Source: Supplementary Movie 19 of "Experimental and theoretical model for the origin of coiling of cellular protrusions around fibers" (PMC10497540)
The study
The authors combine a simulated membrane vesicle with live 3D imaging to ask how the leading edges of cell protrusions move on adhesive fibres of different thickness and cross-section.

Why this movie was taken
It belongs to a set (Movies 19-23) showing C2C12 mouse myoblasts on suspended polystyrene fibres: round ones 200, 1500 or 3000 nm in diameter, or flat ribbons made from 200 nm fibres. The caption does not say which fibre is used here. Magenta is GFP-labelled actin; cyan is rhodamine fibronectin coating the fibres. Imaging is dual-view light-sheet microscopy, shown as a projection; the view appears to be along the fibre axis, so fibres appear as short cyan marks. Coloured dots and lines are overlays from manual tracking of membrane ruffles; each line is a ruffle's path, ending in a circle. There are 120 frames; the clock runs from 00:00 to 04:57, read as min:s (about 2.5 s per frame, an interval given in the methods). Scale bar 10 µm.

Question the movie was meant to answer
How do membrane ruffles at the edge of the cell move relative to the fibre over time?

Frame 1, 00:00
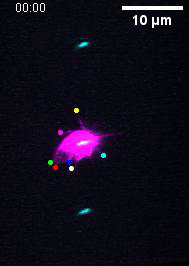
A C2C12 myoblast is gripping a suspended, fibronectin-coated fibre and extending thin actin-rich protrusions into the space around it. We look along the fibre, so this is a projected cross-section. The actin signal surrounds the middle fibre in a mass about 7 µm across, while the fibres on either side, roughly 11-16 µm away, carry no visible cell material. Within the imaged depth the cell therefore appears to hold one fibre only; it could touch others elsewhere.

In cells like this, integrins bind fibronectin and couple the fibre to the actin cytoskeleton. At the free edge, Arp2/3-driven branched actin polymerisation pushes membrane outward as ruffles, while retrograde flow and myosin tension pull it back. In related models, curved membrane proteins recruit actin forces and build sheet-like edges (PMC10203436). In other cells on suspended fibres, protrusion tips coil around the fibre axis, and losing the curvature protein IRSp53 narrows these coils (PMC9982589). The test here is whether ruffles sweep around the fibre, and whether they keep one direction.

The edge is already active and uneven: a broad, faint, fan-like sheet spreads from one lower flank, while narrow spikes project from the top and the opposite side. These are probably a ruffle and either filopodia or sheets seen edge-on. The seven tracking marks sit around the periphery without paths, so no direction can be read yet. The fibre's elongated profile hints at a flat ribbon, but optical blur could also stretch it.

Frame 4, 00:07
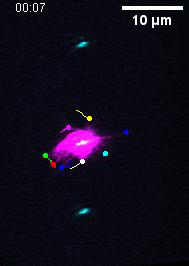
The myoblast's protrusions are beginning to sweep sideways around the fibre, while the actin-rich body stays gripped to it. The clearest case is the top spike, which swings about 2.5 µm in 7 s (roughly 0.3 µm/s) across the top of the fibre while its tip draws in toward the cell. Tracks on the upper flank and at the corner of the fan turn the same way, clockwise in this view, at about 0.2 µm/s. A third, under the fan, mostly pushes about 1.5 µm outward and turns only slightly clockwise. One track on the underside runs the opposite way and inward, and two others barely shift, so the cell has a bias but no common direction yet.

The fibres keep their positions and orientation, so neither fibre twisting nor rotation of the whole cell explains the motion. Because the top spike moves sideways faster than most leading edges advance, it is probably an existing protrusion swinging, or actin assembly shifting along its edge, rather than simple outward growth. The spike on the far flank, now tracked, hardly moves, which fits a filopodium or a stalled edge.

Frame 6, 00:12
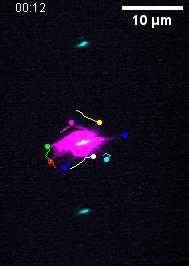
The myoblast's ruffles are now circling the fibre in both directions at once. The top protrusion has stopped drawing in and travels around the fibre about 4 µm from it, still clockwise at 0.3-0.4 µm/s; it has covered roughly 50° since the start. The ruffles on the flank beside the fan also turn clockwise, one by about 1.5 µm. The underside ruffle, which earlier moved partly inward, now slides along the cell edge the opposite way at about 0.4 µm/s.

Opposed motion at similar speeds further argues against the whole cell turning, and suggests that each stretch of edge has its own zone of actin assembly, probably not yet competing with the others. Because the view is a projection, these ruffles may sit at different positions along the fibre.

The fan itself is thinning, leaving a dark notch beneath the body, while a faint strand appears on the upper flank. Probably the sheet is retracting or folding as its branched actin disassembles, although it could also have swung edge-on. The far spike barely moves.

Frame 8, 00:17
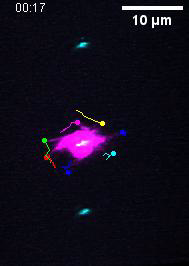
The myoblast's ruffles are still circling both ways, but they are proving short-lived and reversible. The underside ruffle that had been running counter-clockwise is no longer tracked after 00:12; it probably flattened into the body, though it may simply have faded or moved out of view. The lower ruffle beside it, previously carried slightly clockwise, reverses and slides about 1 µm counter-clockwise, extending only slightly, and the far lower ruffle also goes counter-clockwise at about 0.3 µm/s. On the opposite flank, three ruffles keep turning clockwise at roughly 0.2 µm/s, while the top ruffle slows to about 0.1 µm/s.

A reversal within seconds suggests that direction is set locally, by where actin assembly is winning at that moment, rather than by a fixed handedness of the cell.

The notch deepens as most of the fan disappears, and a thin spike now reaches out from the near flank. It could be a new filopodium or the folded margin of the old sheet; a projection cannot separate these.

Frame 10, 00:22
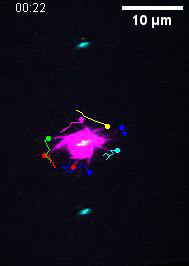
The myoblast is breaking its edge into several narrow, independently moving protrusions. The lower ruffle that had reversed now runs counter-clockwise under the fibre, shifting about 3.5 µm in 5 s. Most of that shift (nearly 3 µm) falls in a single 2.5 s step, which is fast for one protrusion travelling intact, so the track may have passed to a newly arising ruffle. Indeed, two thin spikes now hang from the underside, and one has gained a new track.

The far spike has also begun to move, about 0.8 µm counter-clockwise, while the far lower ruffle extends outward beside a newly visible thin strand. Over the top, ruffles still turn clockwise at 0.1-0.2 µm/s, so the two sets are converging on the far flank. The near-flank spike persists and is drawn in about 0.7 µm.

Actin is probably concentrating into ribs or filopodia as the sheet is lost, though sheets seen edge-on would look similar.

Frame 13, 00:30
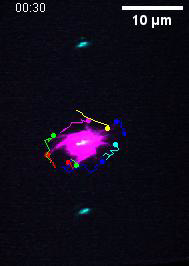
The myoblast's oppositely circling ruffles are now meeting on the upper far flank, where the leading clockwise one has stopped. The top ruffle makes no net progress in 7 s, while the far spike moves 1.3 µm counter-clockwise to the same angle around the fibre, about 2 µm farther out. The stall could reflect competition for actin or membrane, but the two may lie at different positions along the fibre.

The underside splits in direction: one ruffle continues counter-clockwise at nearly 0.4 µm/s, its neighbour moves clockwise and inward by about 1 µm, and a new ruffle arising between them pushes outward and counter-clockwise at 0.25-0.3 µm/s. Beneath it the actin body changes from a flat base with two thin spikes to a single blunt wedge. That favours fresh, local actin assembly, and the spikes' loss within seconds weakens my suggestion of lasting ribs; they were more likely brief filopodia or folds. The near-flank spikes do persist.

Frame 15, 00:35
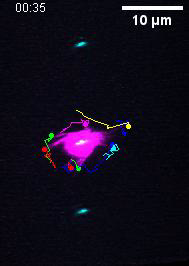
The myoblast is rearranging its protrusions where its oppositely circling ruffles meet, rather than simply halting them. The stalled clockwise ruffle's track leaps about 3.5 µm outward in one 2.5 s step, onto the tracked tip of the far spike, which itself has jumped nearly 2 µm outward; the spike's track continues, and the two marks now coincide. At roughly 1.4 µm/s, the leap is more likely a handover to the spike than the same ruffle travelling, so the stall I linked to competition remains unexplained. Lower on that flank, the counter-clockwise ruffle covers about 3 µm in 5 s and reaches the neighbouring ruffle, which has turned slightly back and inward; they may be fusing, or overlapping in projection.

Underneath, the blunt wedge narrows into a tapering spike. Both ruffles there push outward and counter-clockwise by 0.7-0.9 µm, reversing the one that had retreated. Actin polymerisation is probably refocusing at this tip while the jagged far margin smooths. On the near flank one ruffle still climbs clockwise; the small shifts of its upper neighbour mostly match a slight drift shared by the fibres.

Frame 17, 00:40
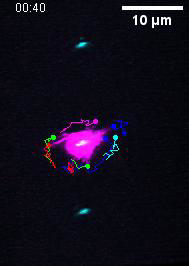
The myoblast is concentrating protrusive activity on the far upper flank, where ruffles arrive from both directions and a short actin-rich point now projects from the previously blunter margin. The ruffle over the top, almost still at first, then advances about 1.6 µm clockwise in 2.5 s. Two ruffles coming up the far flank move counter-clockwise at 0.3-0.4 µm/s and separate to about 1.7 µm, which argues against the fusion I suggested. The track that leapt outward snaps back almost 4 µm, then ends: it more likely switched between short-lived structures again than followed one travelling ruffle. The far spike's tip also comes back by more than 2 µm, and its track continues beside the new actin point.

Underneath, the tapering spike shortens and blunts while its ruffle continues counter-clockwise at about 0.3 µm/s; its neighbour's track ends. Actin assembly is therefore probably moving along the edge rather than building a lasting spike. The near-flank spikes persist, the lower ruffle there climbing about 1 µm clockwise.

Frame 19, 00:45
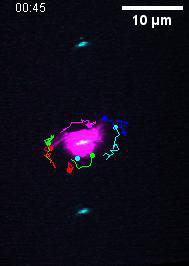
The myoblast has shifted its ruffling toward one direction: nearly every ruffle that moves around the fibre now goes counter-clockwise, so the early clockwise bias has not held. The upper near-flank ruffle reverses first, dropping about 1.4 µm in 2.5 s and then stalling. The top ruffle turns back about 1 µm only afterward, while two far-flank ruffles continue counter-clockwise at 0.3-0.4 µm/s. Because these moves are staggered and one underside ruffle barely shifts, rigid rotation of the cell is unlikely. Probably actin assembly is being reset locally, and the shared direction may be brief.

Underneath, the wedge collapses into a rounded base as its ruffle turns about 15° further and is pulled about 1.2 µm closer to the fibre in the last 2.5 s, which fits retrograde flow or contraction outpacing polymerisation. A new ruffle is tracked nearby, while the long-travelling one that rose from the underside to the far flank is no longer tracked. The far upper point broadens into a frayed fan, probably a re-spreading sheet, and the near-flank spikes fade.

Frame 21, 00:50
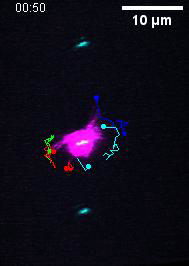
The myoblast is drawing the frayed fan on its upper far flank into a narrow, tapering spike, while its ruffles keep the counter-clockwise bias. The actin point lengthens and swings toward the top over 5 s. Its track moves about 0.9 µm, then jumps some 3 µm outward in 2.5 s. At 1.2 µm/s, beyond the clearly visible actin, this is probably a faint, thin filopodium or sheet edge coming into view rather than steady polymerisation of one tip.

The neighbouring far-flank ruffle turns only about 10° while being drawn in 1.6 µm, and the track over the top ends, so actin and membrane may be gathering into the spike. Underneath, a ruffle shoots out 2.4 µm, then turns back slightly inward, still counter-clockwise, while another track ends.

Both near-flank ruffles also slide counter-clockwise by 0.8-1.4 µm, ending close together beside a still visible strand, so the fading I noted there was not a lasting loss.

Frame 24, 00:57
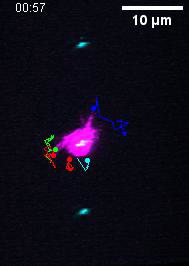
The myoblast is now mainly pulling its edge inward, so the shared counter-clockwise sweep has largely given way to retraction. The tip tracked on the upper spike withdraws about 1.7 µm in 7 s, in small successive steps, and only in the last one turns counter-clockwise by about 0.4 µm. That gradual return fits a thin protrusion shortening, which supports my idea that its outward jump found a faint filopodium or sheet edge. The spike's brighter actin base persists, turns slightly toward the top and gains a faint strand beside it.

Both underside ruffles move 1-1.5 µm inward, mostly after 00:52, leaving a rounded base, and the upper near-flank ruffle comes in about 1 µm. Only its lower neighbour slides counter-clockwise, by about 0.6 µm. Retrograde flow and myosin tension are probably outpacing actin assembly on several sides, though slower polymerisation alone could do this. The far-flank ruffle beside the spike is no longer tracked; it may have merged or flattened.

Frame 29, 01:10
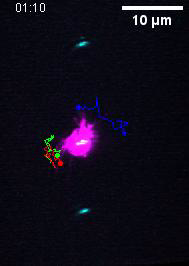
The myoblast's upper protrusion has resumed circling the fibre, still counter-clockwise, while its cell edge elsewhere retracts. The spike swings upright from its tilt toward the far flank, and its tracked tip turns about 25° at a nearly constant distance of 6 µm, so the withdrawal I described there has stopped. Progress is uneven: a 0.9 µm step, a near stall, then 1 µm in the last 2.5 s. In that last step the bright actin spike hardly moves, so the track probably passed to the fainter strand beside it. A second short point separates on the spike's far side, suggesting actin assembly split among several sites.

On the near flank, both ruffles slide counter-clockwise by 1-1.7 µm as the actin-rich arm behind them shortens. Underneath, one ruffle's track ends after 01:00, and the other moves slightly inward and clockwise before ending after 01:05. These ruffles probably flattened into the rounded base, as contraction or retrograde flow outpaced polymerisation locally.

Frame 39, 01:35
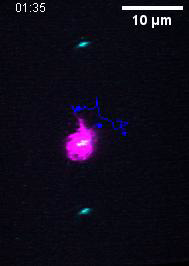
The myoblast is rounding up around its fibre, drawing the near-flank arm into the actin body. The counter-clockwise sweep reverses there: the lower ruffle turns back clockwise by roughly 60° in 20 s while its distance from the fibre falls from nearly 5 to about 2.6 µm. Its neighbour also moves inward and clockwise before its track ends after 01:17. The lower track is gone by 01:35, as is the arm, so both ruffles probably merged into the retracting edge. Contraction and retrograde flow could outpace polymerisation here; the arm's collapse would itself carry the ruffles round, without active coiling. A faint, thin strand hangs about 3 µm beneath the near flank early on, perhaps a filopodium or a retraction fibre left as the edge withdraws.

The upper protrusion has stopped circling: its tracked tip wavers by about 1 µm with no clear net turn. Its actin spike persists, probably because assembly or adhesion is maintained there, while the jagged far points smooth. A ruffle newly tracked beside it at 01:30 moves about 1 µm outward by 01:32, then nearly stops.

By 01:35 the rounded base contains small actin-poor gaps, possibly folds between ruffles or enclosed vesicles.

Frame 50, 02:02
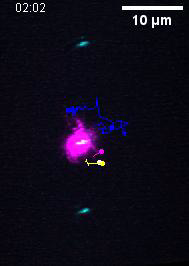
The myoblast is ruffling again after rounding up, and the new ruffles on its underside turn counter-clockwise around the fibre. One, tracked from 01:47, stays nearly still, pushes outward by 01:57, then shifts 2.3 µm toward the far flank in a single 2.5 s step, gaining about 1 µm of distance from the fibre. Its neighbour turns the same way while extending, at about 0.2 µm/s, alongside a small actin point on that flank. A third ruffle is now tracked about 0.5 µm from the first; the two could be parts of one faint sheet. At 0.9 µm/s, the fast shift is probably a handover between them.

Direction is still not shared: the upper far-flank ruffle wanders about 20° clockwise by 01:52, then moves almost straight outward by nearly 2 µm, while the top tip drifts only slightly counter-clockwise as its actin spike shortens and frays.

The base's actin-poor gaps close by 01:40, favouring transient folds over lasting vesicles. A blunt near-flank lobe at 01:45 is soon reabsorbed, followed by a faint skirt underneath, probably because branched actin assembly restarted there against continuing contraction.

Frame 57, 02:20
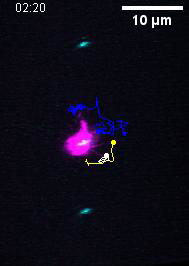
The myoblast is now carrying a ruffle around its fibre in the clearest sustained coiling for some time. From the underside, the leading ruffle first extends outward by about 1 µm, then swings counter-clockwise up the far flank after 02:07. By 02:20 it has turned roughly 45° in 18 s, ending about 5 µm from the fibre, close to its starting distance. Its slower partner zigzags but turns about 20° the same way, so their gap widens from 0.5 to 2.4 µm. They are therefore distinct ruffles, though faint strands from the body suggest they may still share a sheet. An inner ruffle also turns counter-clockwise, but is untracked by 02:15.

The actin body's underside meanwhile draws up about 1 µm as the faint skirt disappears, so contraction or actin disassembly probably continues beneath while assembly shifts sideways. On top, the frayed spike becomes a brighter, firmer column and leans clockwise; its tracked tip shifts about 2 µm the same way, mostly after 02:15. These opposed movements again argue for local control rather than whole-cell rotation.

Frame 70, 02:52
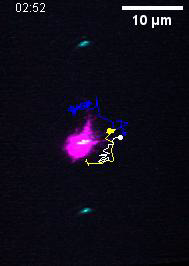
The myoblast keeps carrying ruffles counter-clockwise up the far flank, but the leader stalls and its partner catches up. The leader turns about 20° in the first 5 s, then holds nearly the same angle while moving in and out by about 1 µm. Its follower zigzags until 02:35, then accelerates, for about 35° of turn in all. Their gap widens to 3.6 µm and closes to 1.4 µm by 02:47, before the follower pushes about 1 µm outward.

Thin actin strands that reached down toward the follower at 02:20 now point sideways from the body, so this is probably real movement of an actin-supported protrusion around the fibre. The in-and-out motion suggests assembly and retrograde pull alternating while the net push stays sideways. The upper far-flank ruffle is untracked by 02:25, as the leader nears its place; they may have merged.

The top column leans slightly further clockwise and tapers, fraying by 02:52, while its tracked tip wavers. Underneath, a small actin point emerges late, so the base is no longer just drawing up.

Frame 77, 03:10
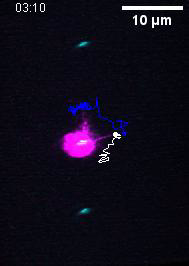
The myoblast has stopped carrying ruffles around the fibre and now holds one thin protrusion out on the far flank while its body rounds up again. This time the actin body does not shrink: its bright cross-section grows by about a fifth, so actin is probably flowing back from protrusions or arriving along the fibre. The leading ruffle slips back clockwise by about 0.6 µm and is no longer tracked by 03:00. It was still about 2 µm from its follower when last tracked, so flattening or fading is at least as likely as merging. The follower turns only 5-7° counter-clockwise in 18 s while moving in and out by roughly 1 µm.

The frayed actin strands on that flank resolve into a single fine line reaching toward the follower, tilting slightly counter-clockwise with it. This is probably a filopodium or a sheet seen edge-on, with polymerisation and retrograde pull nearly balanced at its tip.

The small point I noted underneath is lost by 03:00 and the base draws up about 0.5 µm, so it was only a brief extension. On top, the column shortens, becomes more diffuse and loses its clockwise lean, probably as its actin disassembles or flows back into the body.

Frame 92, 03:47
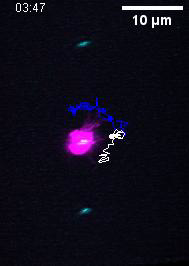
The myoblast now swings its top protrusion around the fibre, clockwise, in the longest sweep that protrusion has made for some time. It first re-forms as a firm column by 03:15, so the loss of actin I described there was only temporary. Its tracked tip then turns about 30° by 03:22, pauses until about 03:40, and gains roughly 20° more by 03:47, staying about 6 µm from the fibre. The actin strands tilt and splay the same way, which favours real sideways movement over a tracking handover, probably as assembly shifts along the protrusion's leading side.

The far-flank protrusion only wavers, ending about 0.5-1 µm closer in as its fine line frays and shortens. The two tips therefore close from about 7 to 3 µm, which again speaks against whole-cell rotation.

After 03:35 the near flank roughens and draws in, narrowing the actin body by about 1 µm, probably through contraction or transfer of material along the fibre, out of this view.

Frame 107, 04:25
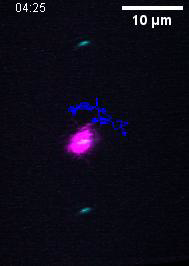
The myoblast has stopped sweeping its top protrusion around the fibre and is pulling it in, so this clockwise coiling also fails to persist. The tracked tip withdraws from nearly 6 to about 4 µm from the fibre by 03:55, then rocks in and out between about 4 and 5 µm. It swings back counter-clockwise by about 20° by 04:05, leans clockwise again at 04:12, and returns by 04:25. The actin strands become more upright and tilt again with it, so the protrusion itself is probably swaying as assembly alternates between its sides. Retrograde flow or slower polymerisation could explain the shortening.

The far-flank ruffle is drawn in more than 1 µm, to about 3.4 µm from the fibre, before it is untracked by 03:55, and its fine actin line gives way to a faint haze; it therefore retracted rather than simply fading. The two tips did not visibly merge after converging.

The actin body becomes obliquely elongated, tapering into the remaining protrusion, probably as cortical actin is drawn toward that side. By 04:25 short, faint fringes appear underneath and on the near flank, perhaps new small ruffles or filopodia.

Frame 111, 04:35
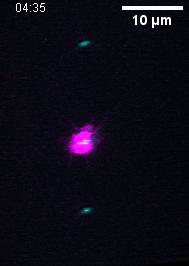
The myoblast no longer has a ruffle circling its fibre. Its remaining top protrusion shortens and splays while the body keeps about the same size. The tracked tip drifts only about 0.6 µm counter-clockwise by 04:30, then nearly holds, and is untracked by 04:35. The protrusion itself persists as a short, blunt actin knob on a narrower neck, so the end of the track does not mean it was lost. By 04:32 a second faint strand diverges toward the near flank, and at 04:35 fine spikes radiate from the knob to both sides. These are probably filopodia or sheet folds seen edge-on, though the track overlay may have hidden the far one earlier. Actin assembly appears divided among several sites, which could leave no net sideways push.

The underside fringe sharpens into a point about 0.5 µm long by 04:30, then is reabsorbed by 04:35, so it did not become a new ruffle. The body becomes only slightly less elongated as its lower near corner rounds, perhaps because cortical tension briefly outweighs local polymerisation there.

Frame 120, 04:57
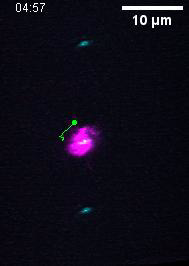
The myoblast starts coiling again before the movie ends, carrying a new ruffle from the near flank toward the top. Tracked from 04:40, the ruffle wavers by about 0.5 µm until 04:50, then turns roughly 45° clockwise by 04:57, staying about 4 µm from the fibre. Its shift of about 3 µm, mostly after 04:52, exceeds 0.5 µm/s; because its actin is barely visible, a handover within a faint sheet is possible. The absence of circling at 04:35 was therefore a pause.

The body regains its oblique elongation by 04:40, so its slight rounding was temporary. Its top knob tapers toward the far flank, then broadens by 04:55 into a blunt lobe with actin-poor gaps, probably a folded or re-spreading sheet. A faint strand reaches about 2 µm below, perhaps a filopodium.

Overall, this cell's ruffles repeatedly circle its fibre, but in either direction, with stalls, reversals and retractions; I see no fixed handedness.

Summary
The myoblast holds one fibronectin-coated fibre in this section, probably through integrins, and ruffles its free edge. Known lamellipodial mechanisms suggest branched actin assembly pushes this membrane outward and sideways while retrograde flow and myosin tension draw it back; neither is imaged here.

Early on (00:00-00:40), a broad sheet breaks into several protrusions, and ruffles circle the fibre both ways at roughly 0.1-0.4 µm/s. A brief counter-clockwise bias around 00:45-00:50 gives way to retraction by 00:57, and the near-flank arm is drawn into the body by 01:35. Ruffling resumes from about 01:47, with two ruffles carried counter-clockwise up the far flank until about 02:47. The actin body enlarges and rounds by about 03:15. The top protrusion then sweeps clockwise by about 50° (03:10-03:47), withdraws, and is a short knob by 04:35. A last ruffle turns clockwise at 04:50-04:57. Neighbouring fibres carry no visible cell material throughout.

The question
Ruffles move around the fibre as well as in and out from it, mostly as partial arcs, some 4-6 µm from its centre. They go in either direction, sometimes simultaneously, with stalls, reversals and withdrawals. The widest sweep belongs to one track, which starts on the far spike at 00:02, turns roughly 95° counter-clockwise over the top by 01:20, and later returns some 65° clockwise by 03:47. I saw no ruffle complete a full turn.

The movie answers the question partly. Opposed motion is clearest at 00:12-00:30, retraction at 00:57, sustained coiling at 02:07-02:47 and 03:10-03:47, and renewed coiling at 04:50-04:57. Projection hides movement along the fibre, many tracked edges have little visible actin, and some jumps are probably handovers between ruffles. One cell on an unstated fibre cannot show how thickness or shape matters.

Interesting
1. Neighbouring ruffles turn oppositely and reverse within seconds. Direction may be set by local actin assembly, without fixed handedness. I am fairly confident of the motion, less of the cause. In other cells on suspended fibres, losing IRSp53 narrows coils at protrusion tips (PMC9982589). Test: image Arp2/3 and IRSp53 in 3D, then activate Rac locally on one side of a ruffle.

2. One protrusion is tracked continuously from 00:02 to 04:32, while most other tracks last about a minute or less. It swings widely rather than staying put, so a fixed adhesion site alone would not explain its persistence; a long-lived, mobile assembly site might. Because its track includes jumps of 2-3 µm, I am unsure that it is one structure. Test: co-image paxillin and inhibit formins or Arp2/3.

3. Tracked ruffles fall from seven at the start to one at the end, and the bright actin cross-section falls by about half, but not steadily: it grows again between about 02:20 and 03:15. The fibronectin signal on the neighbouring fibres also drops by about half, which suggests bleaching. In another cell of this set (Movie 20), tracking ends while protrusions are still visible. Fading and selective tracking therefore probably contribute to the decline; tension, movement of material along the fibre and phototoxicity remain possible. Test: image a membrane marker along the whole cell at different light doses, with and without blebbistatin.

